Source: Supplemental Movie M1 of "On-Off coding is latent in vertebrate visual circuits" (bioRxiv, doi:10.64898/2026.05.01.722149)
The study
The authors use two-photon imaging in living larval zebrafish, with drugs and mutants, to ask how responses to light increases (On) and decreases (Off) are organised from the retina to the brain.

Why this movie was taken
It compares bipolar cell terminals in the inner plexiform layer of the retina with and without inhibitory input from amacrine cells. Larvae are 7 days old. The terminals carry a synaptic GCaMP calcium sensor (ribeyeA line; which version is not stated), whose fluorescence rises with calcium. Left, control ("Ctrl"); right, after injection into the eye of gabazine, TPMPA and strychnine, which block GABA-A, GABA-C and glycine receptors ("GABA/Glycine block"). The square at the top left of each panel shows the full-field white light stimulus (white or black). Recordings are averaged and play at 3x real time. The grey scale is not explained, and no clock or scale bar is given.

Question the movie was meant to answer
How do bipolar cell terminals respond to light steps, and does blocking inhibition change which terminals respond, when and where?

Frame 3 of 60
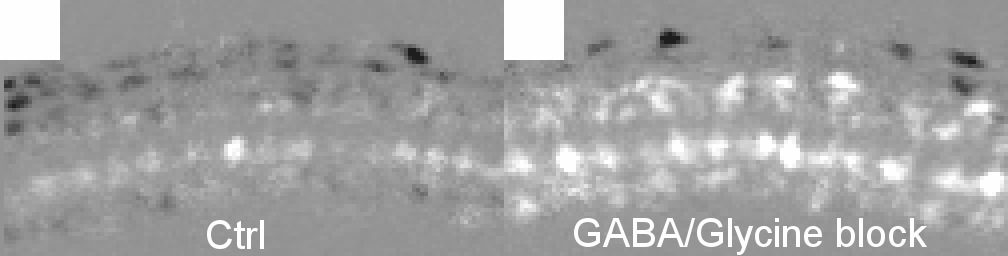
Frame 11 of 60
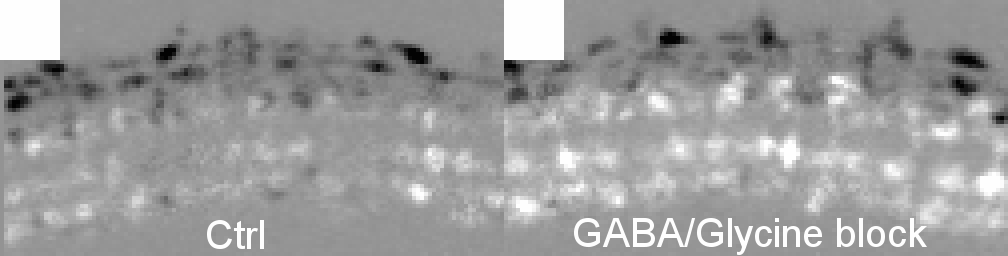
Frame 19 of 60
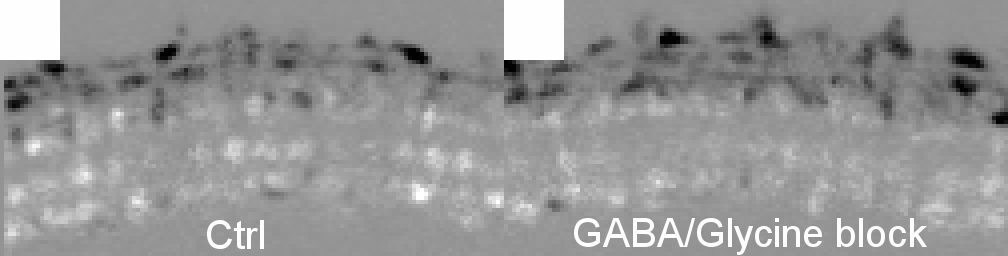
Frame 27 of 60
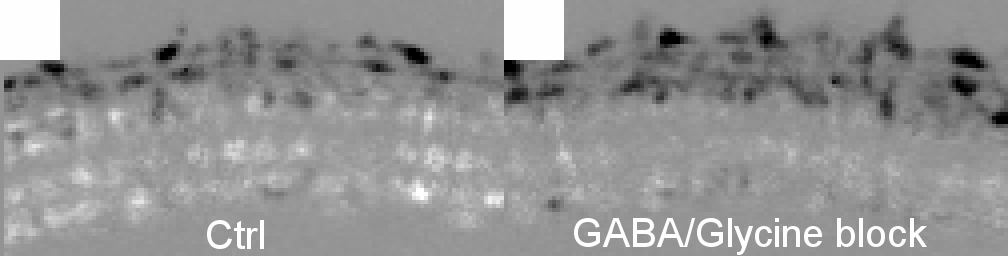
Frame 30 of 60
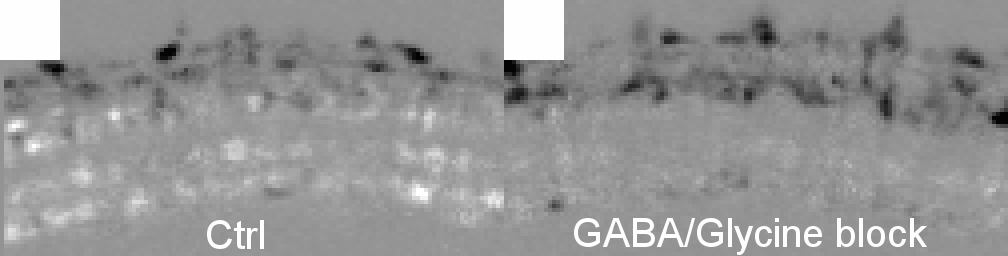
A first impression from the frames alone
Blocked inner Off-side sites respond at twice the stimulus rate, rising after both light steps. Seen: many sites here are strongly raised in frames 3-9, fall by 19-29, rise again in 33-41, and fall below baseline by about 51-60. Control sites at this depth mostly follow one polarity. Established: mixed On-Off responses were reported in the zebrafish Off layer with the same drugs (PMC7619013). Inference: inhibition may normally veto an On input to Off-side terminals, so polarity purity would be partly built in the inner retina. Out-of-focus overlap of separate On and Off terminals could produce the same pattern.

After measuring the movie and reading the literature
Without inhibition, some retinal terminals signal both light steps
In one recorded field with inhibition blocked, 11 of 71 segmented bipolar terminal sites brighten after both light-on and light-off, against 0 of 80 in the control field; this is the source paper's own headline result.

Bipolar cell terminals carry light increases and decreases to the inner retina in separate On and Off layers. In this movie the control keeps them separate. With GABA and glycine receptors blocked, a strip along the inner edge of the Off layer brightens after both light steps.

What cannot be tested comes first: labelling is dense and the drug field is a nearby region, not the same terminals. No single terminal is isolated or followed before and after drug.

The observation itself holds. In one block field 11 of 71 segmented boutons respond to both steps, 10 of them in the strip, against 0 of 80 in one control field. By pixel the counts are 595 and 2, and 581 of the 595 dip below zero after each rise. Scaling thresholds to each panel leaves 452 against 3, so display gain is not the cause. About a tenth of strip pixels clip.

Whether one bouton does both is less certain. Once the strip is flattened and depth trends removed, fine On and Off structure correlates at r=0.37, above every shifted comparison, and 15 of 17 On maxima also have an Off excess over their surround. Other tests are weaker: compared only sideways, 10 of 17 show an Off excess against 7.7 expected (mean p=0.04); maxima coincide marginally (p=0.065); unfiltered correlations in the middle and inner thirds miss significance; On and Off peaks sit 4-5 native pixels apart in depth. Adding a pure On and a pure Off trace fits the mean with R2 of 0.96, which both readings predict. I put true mixing at most strip boutons of this field at about 75%. That an On input specifically is vetoed is untested here.

No other movie blocks inhibition in bipolar cells. Both movies that block it elsewhere, in ganglion cell dendrites and brain, show frequency doubling.

This is the source paper's headline result. Fig. 2C shows this strip in white and Fig. 2D plots one such site with two transients. The text cites the movie and reports about one third of terminals in two strata; in this field the deeper stratum contributes only one bouton by my threshold. Combined GABA block suffices and single drugs do not. Blocking kainate receptors or losing EAAT5b unmasks the opposite sign in the same strata. PMC7619013 reported the same effect earlier, with ROI counts suggesting shared data.

The finding is real, already reported and plotted, and leaves nothing new. Optical overlap remains for sparse labelling to settle.

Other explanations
1. Overlap of separate On and Off terminals enlarged by the drugs (about 18% as main cause, and likely contributing at some pixels). For: additive fit, depth offset, weak horizontal test. Against: correlated fine structure, blurred amplified control. Blur of control does not fully exclude it, because the drug changes which terminals respond.
2. Display gain or mean subtraction (<2%): against, 452 against 3 pixels at relative thresholds.
3. Motion or stimulus artefact (<1%): against, neighbouring layers keep one polarity in the same frames.
4. General hyperexcitability or coupled-network spread in place of own photoreceptor input (about 5%): against, restriction to strata and the paper's receptor manipulations; the movie itself cannot exclude it.

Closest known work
PMC7619013 (opened, passages read): same drug cocktail and SyjGCaMP8m bipolar terminals in larval zebrafish; reports unmasked "intrinsically On-Off" terminals, 7.6% of central (mostly Off layer) and 19.3% of peripheral (mostly On layer), never in control. Differs: lower fractions, no receptor mechanism. Its peripheral counts (1,526 and 1,639 ROIs, 13 fish) nearly equal Fig. 2 here (1,527 and 1,639, 13 fish), so shared data are likely (inference) and it is not counted as an independent repeat.
PMC4848346 (opened, passages read): crossover inhibition from the On pathway, through GABAergic amacrine cells, onto zebrafish Off terminals; the passages found do not report On-Off terminals after block.
PMC11288666 (listing only, not opened): EAAT5b and EAAT7 in zebrafish On-bipolar responses.
Left as new from this finding: nothing.

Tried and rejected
Registering control to block: best correlation 0.33, unusable. Linear unmixing as a test of overlap: uninformative, since both readings predict it. Frequency doubling in noisy M2 panels: not used. Marker timing in M3: its square turns black at frame 31 of 48, while activity changes from about frames 25-27, so marker timing was not used. In M1 the Off rise starts at frame 30, one frame before the marker; minor.

